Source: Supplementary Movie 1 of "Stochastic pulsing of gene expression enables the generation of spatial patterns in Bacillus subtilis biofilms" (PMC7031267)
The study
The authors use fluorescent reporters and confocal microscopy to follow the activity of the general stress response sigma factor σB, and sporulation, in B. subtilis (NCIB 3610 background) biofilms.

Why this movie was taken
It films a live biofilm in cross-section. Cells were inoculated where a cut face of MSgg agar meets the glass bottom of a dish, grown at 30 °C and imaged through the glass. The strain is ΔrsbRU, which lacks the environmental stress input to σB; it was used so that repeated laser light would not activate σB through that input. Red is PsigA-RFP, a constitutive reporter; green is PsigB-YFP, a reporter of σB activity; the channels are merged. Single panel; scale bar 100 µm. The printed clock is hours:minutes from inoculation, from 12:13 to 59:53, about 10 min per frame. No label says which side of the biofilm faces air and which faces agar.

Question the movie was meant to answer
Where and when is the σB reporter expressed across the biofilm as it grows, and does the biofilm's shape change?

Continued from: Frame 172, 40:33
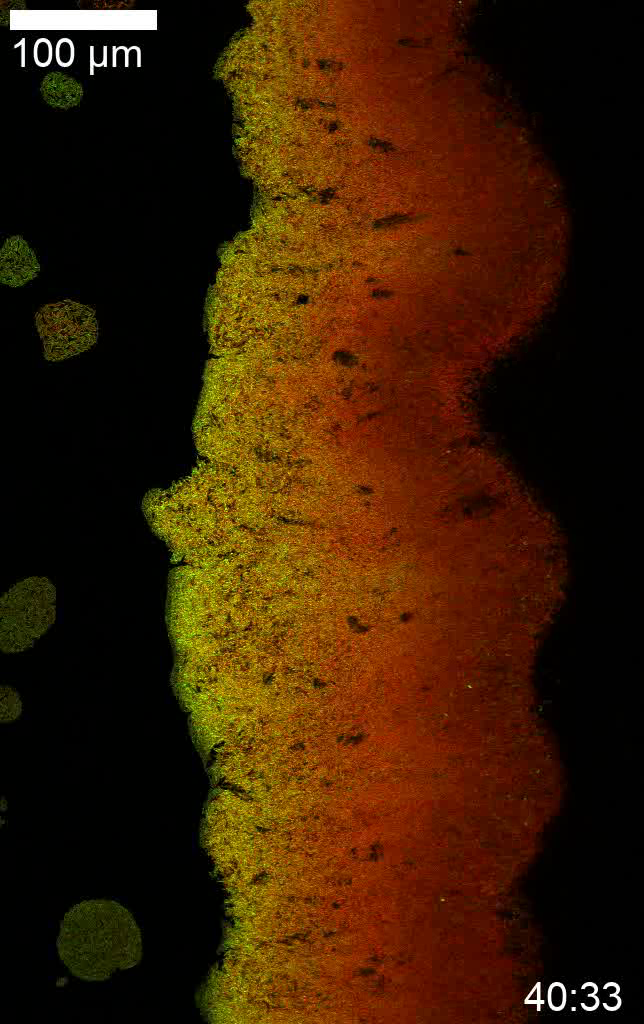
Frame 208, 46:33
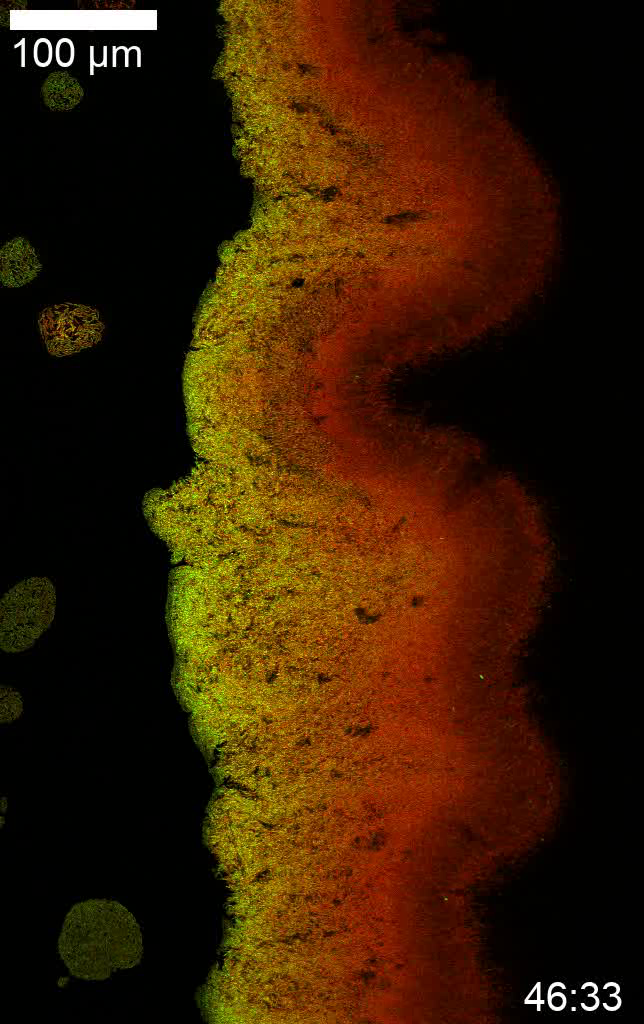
The biofilm's fold now bends its full thickness, where earlier only the smooth face deformed. The main notch deepens by about 60 µm, speeding up from about 8 to 13 µm per hour and slowing only after about 45:30. From about 43:00, as it accelerates, the lobed edge behind it bows outward, by roughly 8–14 µm, ending its long immobility. Gaps behind neighbouring bulges drift about 5–15 µm the opposite way. This pairing strongly supports compressive buckling. Yet the layer at the fold thins from about 190 to 145 µm, and the bulges do not advance, so cells must also be squeezed sideways, lost or lifted from focus. A dim arc inside the fold could reflect any of these, or cell death.

PsigB-YFP has nearly levelled off, changing by only a few percent through the lobed half. Its zone reaches deeper, to about 165 µm, only beside the lower bulge, where cells themselves move toward the face, so movement probably carries part of it. PsigA-RFP falls by about a fifth along the smooth face but rises slightly just behind it, so an RFP-dominated band stands out and follows the notch's contour. Folding may simply carry the cells along, or distance from this face may set σB activity. No synchronous burst appears.

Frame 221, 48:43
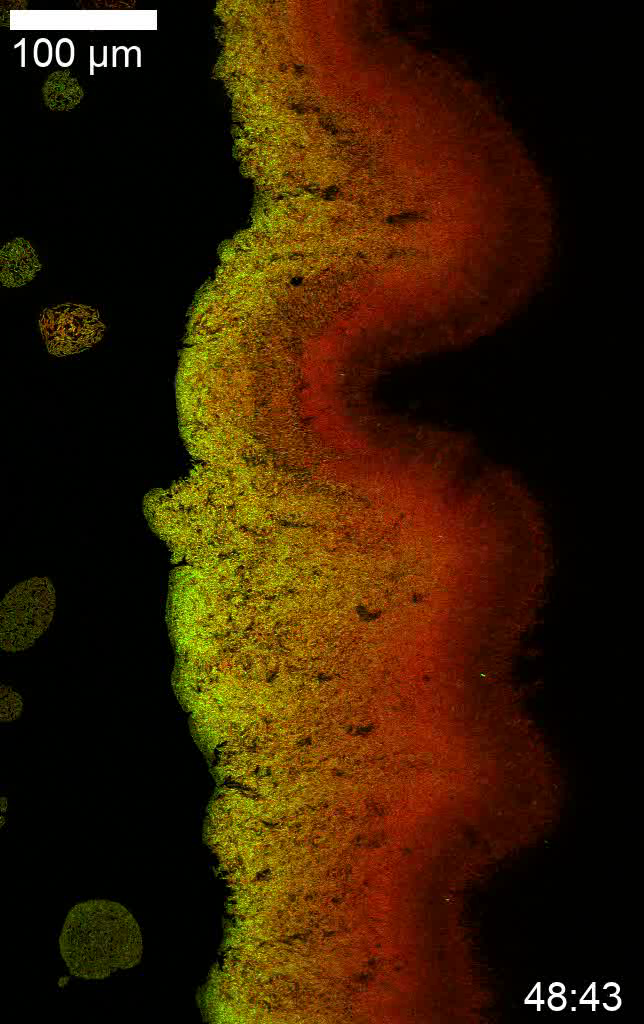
The biofilm keeps buckling, and the fold now shifts almost as a unit. Behind the notch, the lobed edge bows outward by about 5–6 µm and cells inside the fold move with it by about 5–9 µm. The notch tip advances slightly more, about 10–12 µm, so the layer there thins only a little, from about 146 to 139 µm, partly because its surface cells fade. Bending therefore dominates. The upper bulge recedes about 5 µm, and most gaps away from the fold barely move, including those in the smooth half, so the earlier drift toward that face has ended.

A dim, speckled arc becomes more distinct between the fold's outer YFP-rich cells and inner RFP-rich band. Cells there may be dying, separating under strain or leaving the focal plane. Localized death has been reported to cause wrinkles in other *B. subtilis* biofilms (PMC7023499), but this arc became obvious only after folding began, so it does not show that death started the fold.

PsigB-YFP gains ground by only a few percent through the interior below the fold, without a burst. The RFP-rich band stands out more sharply as cells along the smooth face lose roughly a sixth of their signal in both reporters, through less reporter, cell loss or poor focus.

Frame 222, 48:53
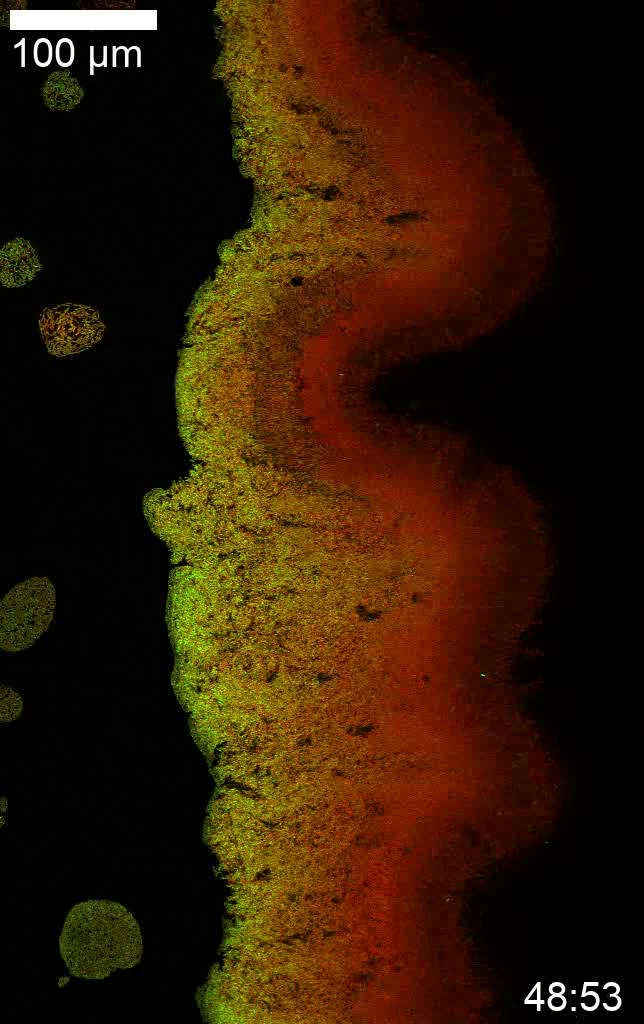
The biofilm is mechanically still over these ten minutes. Its lobed edge, the internal gaps and the bulges hold position, and any advance of the notch tip is at most about 2 µm. That fits the slow bending just before, about 5–6 µm of outward bow over more than two hours, which would be too small to see in one interval, so this pause does not show that buckling has ended.

The thick layer appears dimmer, by about 10% in both reporters and most clearly in the PsigA-RFP-rich band around the notch, while most isolated clusters brighten, some by about a quarter. As at 34:33, stable protein should not fall this fast across so many non-growing cells while neighbouring clusters gain, and the band's fine texture also coarsens, so focus or image processing is a likelier cause than falling σA activity or sudden lysis. The band's sharper appearance at 48:43 therefore deserves less weight.

PsigB-YFP remains strongest toward the lobed edge, with no burst. The dim arc persists without clearly widening, so cell death there remains unproven.

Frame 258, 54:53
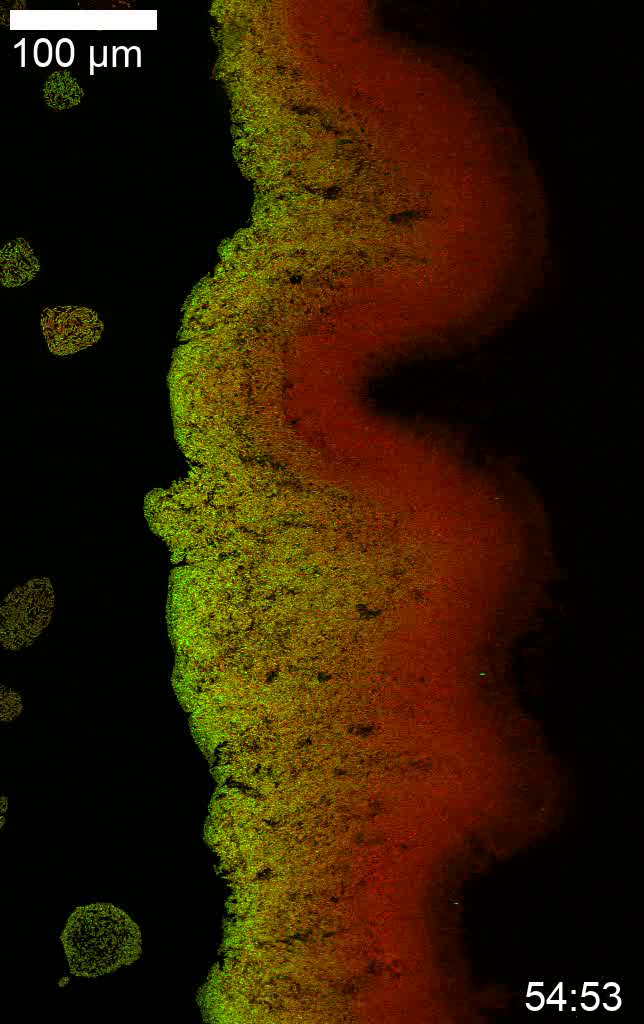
The biofilm keeps bending slowly, confirming that the pause at 48:53 was not the end of buckling. Behind the main notch, the lobed edge bows outward by about 5–6 µm, but the notch tip advances only about 4 µm by about 52:00 and then holds, and gaps away from the fold barely move. Bending is thus running down. The inner boundary of the PsigA-RFP-rich band advances further, roughly 10 µm, so cells of the dim arc are probably being compressed or brought back into focus. The arc narrows and loses contrast, which weakens the case for spreading cell death there.

PsigB-YFP increasingly dominates over PsigA-RFP through the lobed half, and the two layers separate more sharply. YFP rises only about 5% while RFP falls by a similar fraction, so declining RFP contributes as much as continuing σB output; no burst appears.

The largest isolated cluster turns from evenly filled to gap-riddled while shrinking by about a tenth in area, and the lobed half also becomes more speckled. Individual starved cells are probably lysing or losing reporter, possibly during sporulation, but spores cannot be identified here and a focus change remains possible.

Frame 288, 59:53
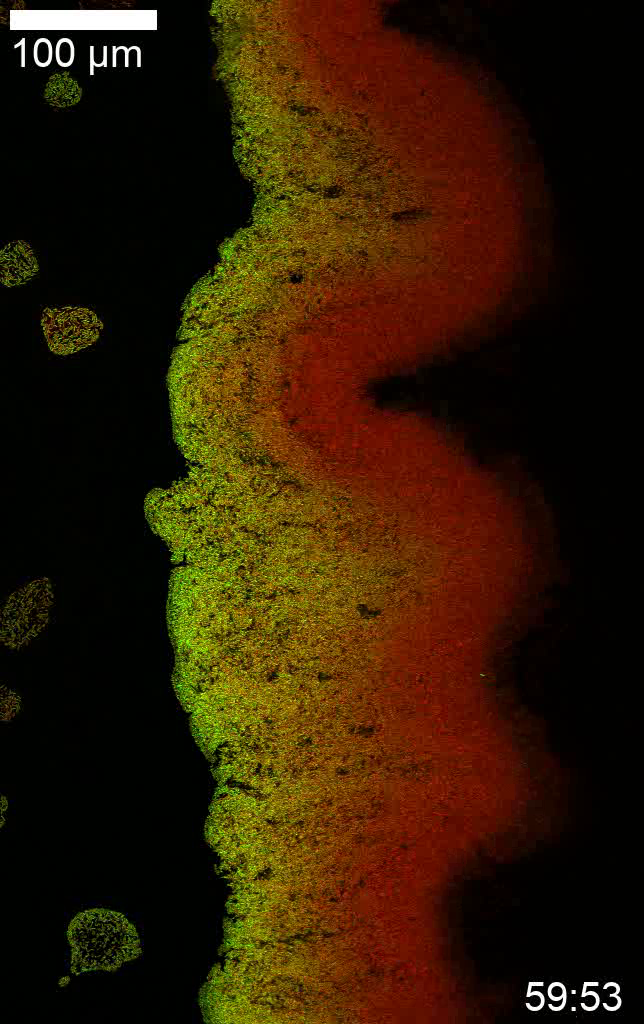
The biofilm has nearly stopped bending: the lobed edge and most internal gaps hold position, and the notch advances no further. Just outside its tip the notch closes from about 40 to 20 µm wide, forming a sharper cleft, while its outer mouth hardly changes, so residual compression is probably drawing the fold's flanks together. The lowest notch deepens by at most about 4 µm.

PsigB-YFP remains strongest in the lobed half but no longer gains ground. Cells inward of the rim shift slightly back toward PsigA-RFP, and the RFP-rich band holds its contour, so the increasing YFP dominance noted at 54:53 has stalled. σB output therefore ends as a stable depth pattern with cell-to-cell variation and no synchronous burst. Retained stable YFP may contribute, so the late signal does not prove current σB activity.

The largest isolated cluster contracts by about 4–6 µm, hollows, and becomes tapered at one end, and a neighbouring elongated cluster also shrinks slightly, dims and turns gap-riddled. This strengthens the case for lysis or cell loss there, although drying or movement out of focus could contribute. Sporulation cannot be assessed with these reporters.

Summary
*Bacillus subtilis* biofilm cells divide within a shared matrix, so cells at different depths face different supplies. RsbW restrains σB until dephosphorylated RsbV binds RsbW. Without RsbRU, the remaining triggers are probably energy stress through RsbP or spontaneous circuit activity.

At 12:13, chains of cells lie between two denser margins of a strip about 65 µm wide. The lobed side expands rapidly, slowing from about 14:00; by 18:53 the layer is roughly 200–235 µm thick, and PsigA-RFP increasingly dominates toward the smooth side, where PsigB-YFP falls. By 22:53 the lobed half is almost at rest, while the smooth half keeps moving toward its face until after 40:33. From about 24:33 that face indents, and net thickening has largely ended by about 28:03, so cells are probably lost there.

PsigB-YFP climbs slowly in the lobed half throughout; from about 35:00 RFP plateaus and YFP rises faster, so the balance turns toward σB. The notch deepens from about 38:33, fastest around 43:30–45:30, and from about 43:00 the opposite edge bows outward, consistent with compressive buckling. By 59:53 the notch lies about 120 µm behind its neighbouring bulges, bending has nearly stopped, and the two reporter zones remain stable.

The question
The movie answers partly where and when, and clearly whether shape changes. PsigB-YFP is relatively strongest at the lobed face: the bias is visible at 18:53, confined mainly to a rim at 34:23, and broad at 46:33 and 59:53. Its ratio to RFP first falls, then rises from about 35:00, after growth there has stopped; no synchronous burst appears. The biofilm changes from a strip to a thick layer, then folds deeply (34:23 to 59:53).

Because air and agar are unlabelled, the pattern cannot be firmly tied to "top" or "bottom". YFP retention, maturation, focus and merged display also prevent converting it directly into σB activity. Single-cell pulses are unresolved here, but in a close-up movie of the same strain a tracked edge cell's YFP rises and falls several times over hours, so the steady zone may average many unsynchronised pulses.

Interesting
PsigB-YFP accumulates where cells have stopped moving and stays low where they still expand. Arrested growth may trigger σB through energy stress, or may only spare YFP from dilution. The match is clear, its cause uncertain. The PsigA-RFP-rich band also bends with the main notch (46:33, 59:53), as if cells carry their state or supply from this face sets it. Tracking cells, or reversing the oxygen or nutrient supply with an unstable σB reporter, would separate these.

The smooth face indents while the lobed edge behind it bows outward. If agar lies at the smooth face, the biofilm may be peeling from it and opening a channel; *Vibrio cholerae* biofilms wrinkle and then delaminate this way (PMC6453567), and channel-like folds form in *B. subtilis* colonies (PMC7023499). Buckling is likely; delamination is a guess. Labelled agar and fluid tracers could test it, with matrix mutants testing stiffness.

Isolated clusters become gap-riddled, and the largest, after growing to almost 60 µm across, contracts by 59:53. Starved cells may lyse, or sporulating mother cells may lose reporter. Cell loss is plausible, but focus or drying could mimic it. A death dye, a sporulation reporter and z-stacks would distinguish these.

